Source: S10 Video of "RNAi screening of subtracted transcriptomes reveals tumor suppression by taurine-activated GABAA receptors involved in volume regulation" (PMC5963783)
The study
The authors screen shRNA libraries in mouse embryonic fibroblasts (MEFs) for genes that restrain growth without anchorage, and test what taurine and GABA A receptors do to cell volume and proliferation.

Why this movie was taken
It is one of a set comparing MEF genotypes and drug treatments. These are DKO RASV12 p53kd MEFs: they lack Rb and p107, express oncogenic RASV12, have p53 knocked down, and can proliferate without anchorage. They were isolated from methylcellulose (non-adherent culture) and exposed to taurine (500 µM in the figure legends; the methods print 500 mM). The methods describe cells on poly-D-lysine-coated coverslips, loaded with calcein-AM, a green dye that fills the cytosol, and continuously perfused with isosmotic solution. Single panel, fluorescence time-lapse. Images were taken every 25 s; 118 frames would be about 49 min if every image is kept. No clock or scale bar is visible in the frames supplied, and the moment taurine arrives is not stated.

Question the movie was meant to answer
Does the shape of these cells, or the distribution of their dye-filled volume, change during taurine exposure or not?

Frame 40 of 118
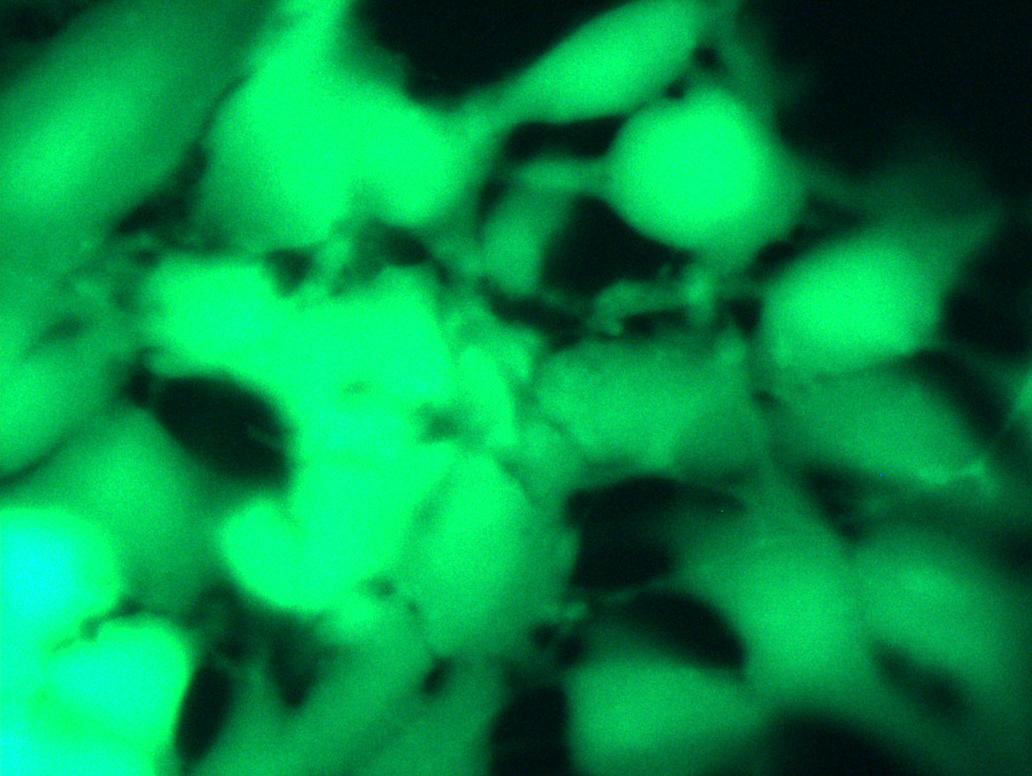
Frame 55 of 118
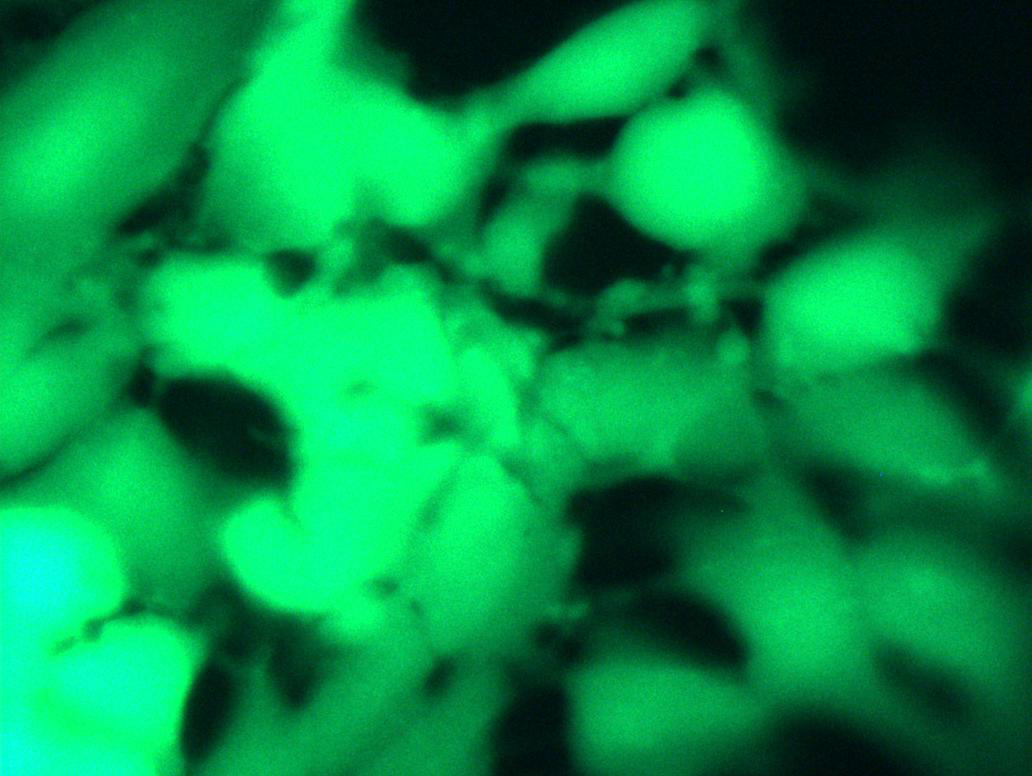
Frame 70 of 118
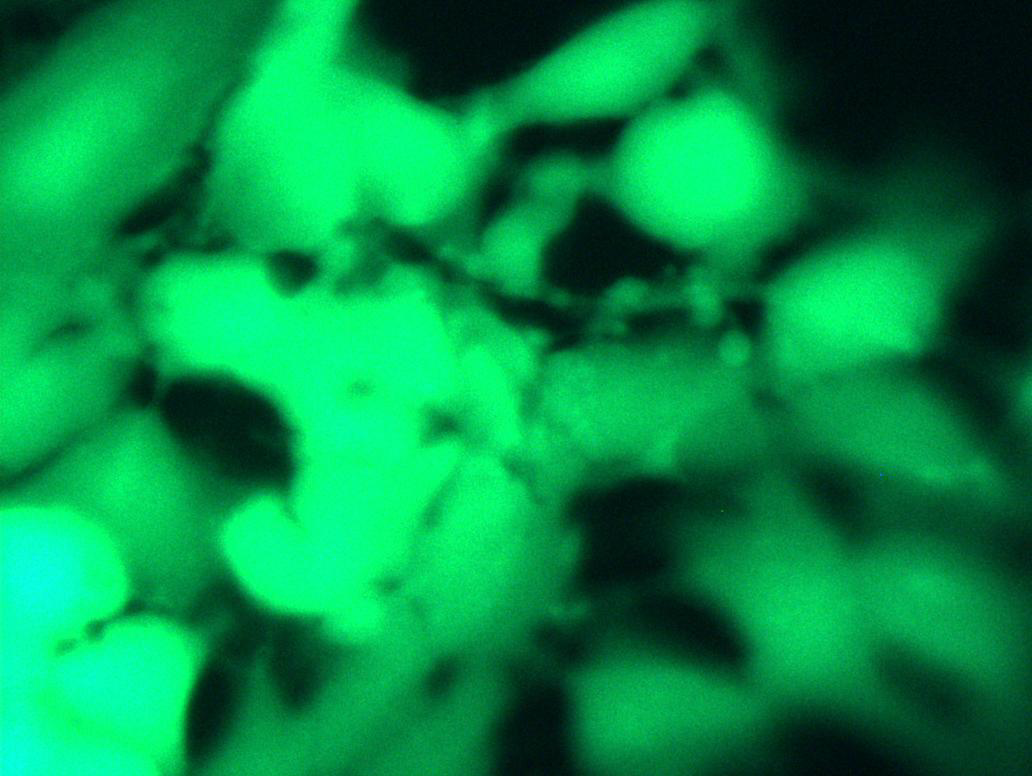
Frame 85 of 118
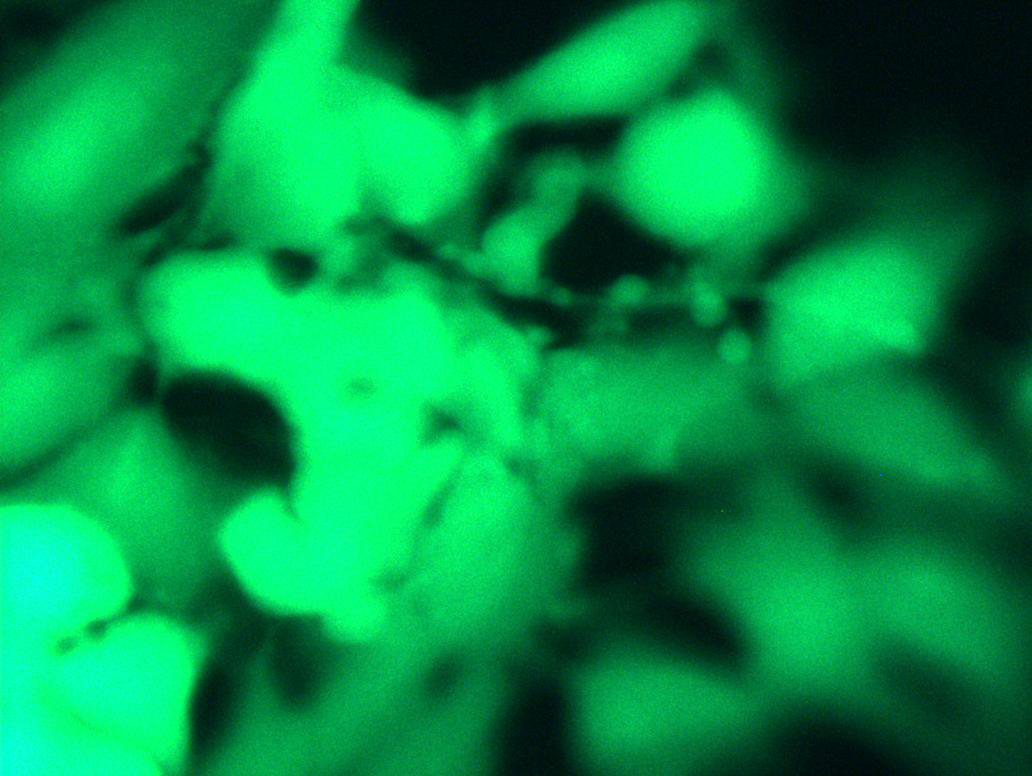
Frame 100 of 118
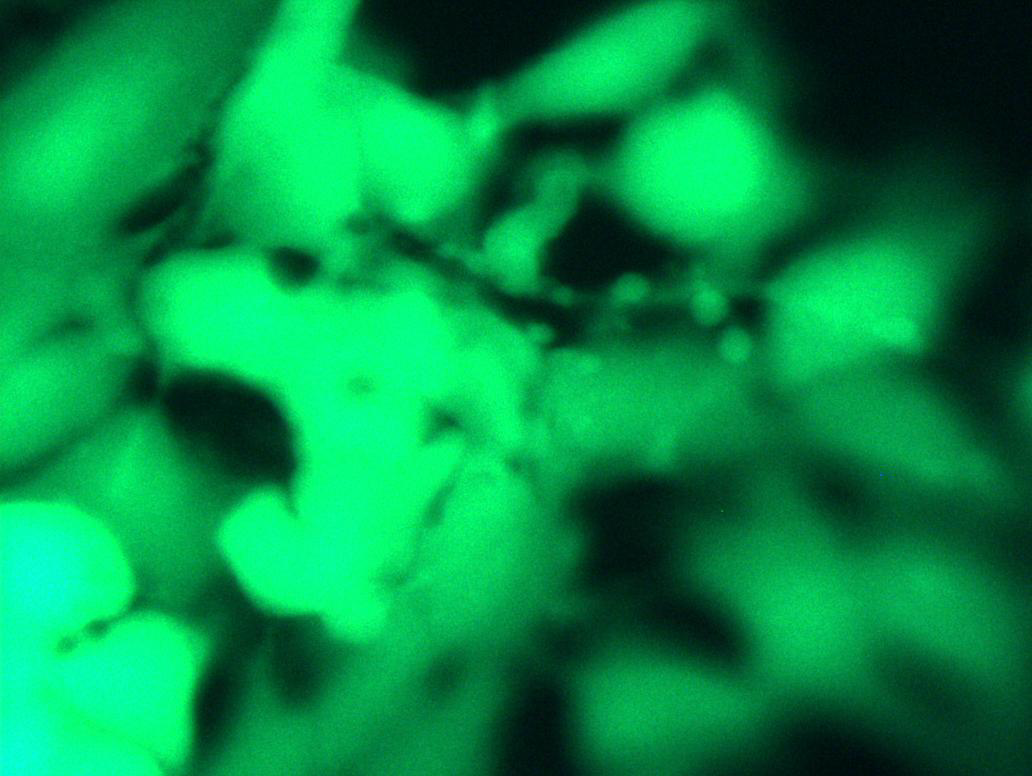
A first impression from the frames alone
One very bright cell slowly pushes out a large smooth lobe while its neighbours keep their outlines. Seen: the flank creeps into the gap through frames 40-113 and ends as a nearly spherical, calcein-filled lobe in frames 115-118, where the same space was dark at a roughly similar plane near frame 45. Known: ordinary blebs expand and retract within a minute or two. A bulge that keeps growing for tens of minutes without retracting suggests failed cortex repair, a stable bleb or a broad lobopodial protrusion. Inference: this cell may be a lone responder in an otherwise steady population, perhaps with more chloride channel activity or a weaker cortex. It may instead be an early stressed cell. Taurine cannot be named as the cause, because its arrival is unknown and there is no vehicle control here.

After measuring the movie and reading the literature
A late dye-filled bulge in one bright cell
In a movie captioned as showing no response to taurine, one very bright cell edges slowly into a gap and then, across a jump in stage position and focus five frames before the end, a large roundish dye-filled bulge appears that looks like those counted as responses in other cells; its cause is untested.

One large lobe, in one cell of one movie, was followed for five of 118 frames. Its cause was not tested: there is no vehicle movie, taurine's arrival is unknown, and there is no z-stack or marker for membrane, actin or death.

The cell is one of a few very bright cells at the lower left of a crowded field of DKO RASV12 p53kd MEFs. Green is clipped there, so I measured blue, which still varies with brightness. Two events were joined by the first reader. First, from frame 25 to 112 the flank spreads into the gap by about 15-29 px, with stable edge width at the two cleanest positions. Other cells shift as well: the upper bright cell advances 12-16 px, cluster edges recede, and small round bodies appear or sharpen elsewhere. Some of this is focus drift. The cell is not alone among steady neighbours.

Second, a roundish lobe fills the gap in frames 114-118. The gap is dark at 113, and between 113 and 114 the field jumps about 37 px and refocuses. When late frames are paired with earlier ones of similar focus, the lobe site rises from 40-52 to 107-114, while a region beside it falls slightly. One pair (114-29) is weaker, since the upper gap also brightens. New dye-filled material is there, but slow growth, persistence and a lobopodial mechanism are not shown.

Taurine-treated S2 and S8 form similar round protrusions, as does Fig 4B; sampled frames of S4, S5 and S6 show none this large. The text says this genotype did not respond, yet Fig 5E plots about 9% responsive cells. The lobe is most simply a protrusion of that kind. Against this stand a single event, timing at the jump, and an imperfect circle.

A stressed cell is a serious rival. The two bright cells dim most across the break (0.76, 0.71), but others reach 0.80-0.81 and earlier fading is not selective, so dimming decides nothing. Movement of the bright pile at the stage jump is also possible.

The nearest paper opened is the source itself. Ordinary blebs last one to two minutes, so five frames cannot tell transient from stable, and blebbing of only some cells is known. What remains new is one undescribed event in a movie captioned as non-response, next to a jump in the record.

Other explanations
1. Stress or early-death bleb (light, dye load, perfusion), about 25%. For: very bright cell; in S2 and S8 whole fields lose dye as spheres form. Against: no dye-loss collapse of this cell, and its fading over 31-113 matches another cell's. Overlaps with the best explanation; these movies cannot separate volume seclusion from injury blebbing.
2. Mechanical change at the stage/refocus event, or another part of the bright pile (largely out of field below) moving into view, about 15%. For: timing at the jump. Against: neighbours align while the lobe site brightens strongly.
3. Lobe present all along and revealed by focus, about 5%. Against: gap dark in every paired earlier frame. For: tilt at the left edge was not matched and one pair aligned poorly.
4. Actin-driven spreading: possible for the slow creep of frames 25-113; not testable without markers.

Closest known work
PMC5963783 (opened; nearest): same assay, dye and protrusion form, and an about 9% bar for this genotype; what is left as new is only this one undescribed event and its timing next to a stage/focus jump. PMC4632591 (opened, passages): ordinary blebs expand in 10-30 s and retract in 1-2 min; also models non-retracting blebs; our five frames cannot be classed. PMC10778383 (opened, passages): only a subset of HT1080 cells bleb, related to vimentin; different cells and stimulus. PMC4328143 (search result only, not opened): stable-bleb migration in zebrafish embryos.

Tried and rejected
Green intensities (saturated). Focus reveal: largely rejected by plane pairing, with one weaker pair (114-29). Slow growth of the lobe: rejected, dark at 113 and filled at 114. Growth within 114-118: not usable (focus drift; edge values not monotonic). Lone responder among static neighbours: rejected. Selective dye loss from the bright cell: not supported. Failed traces not used: top mass, lower dim cell, round top cell toward SW, beadC.

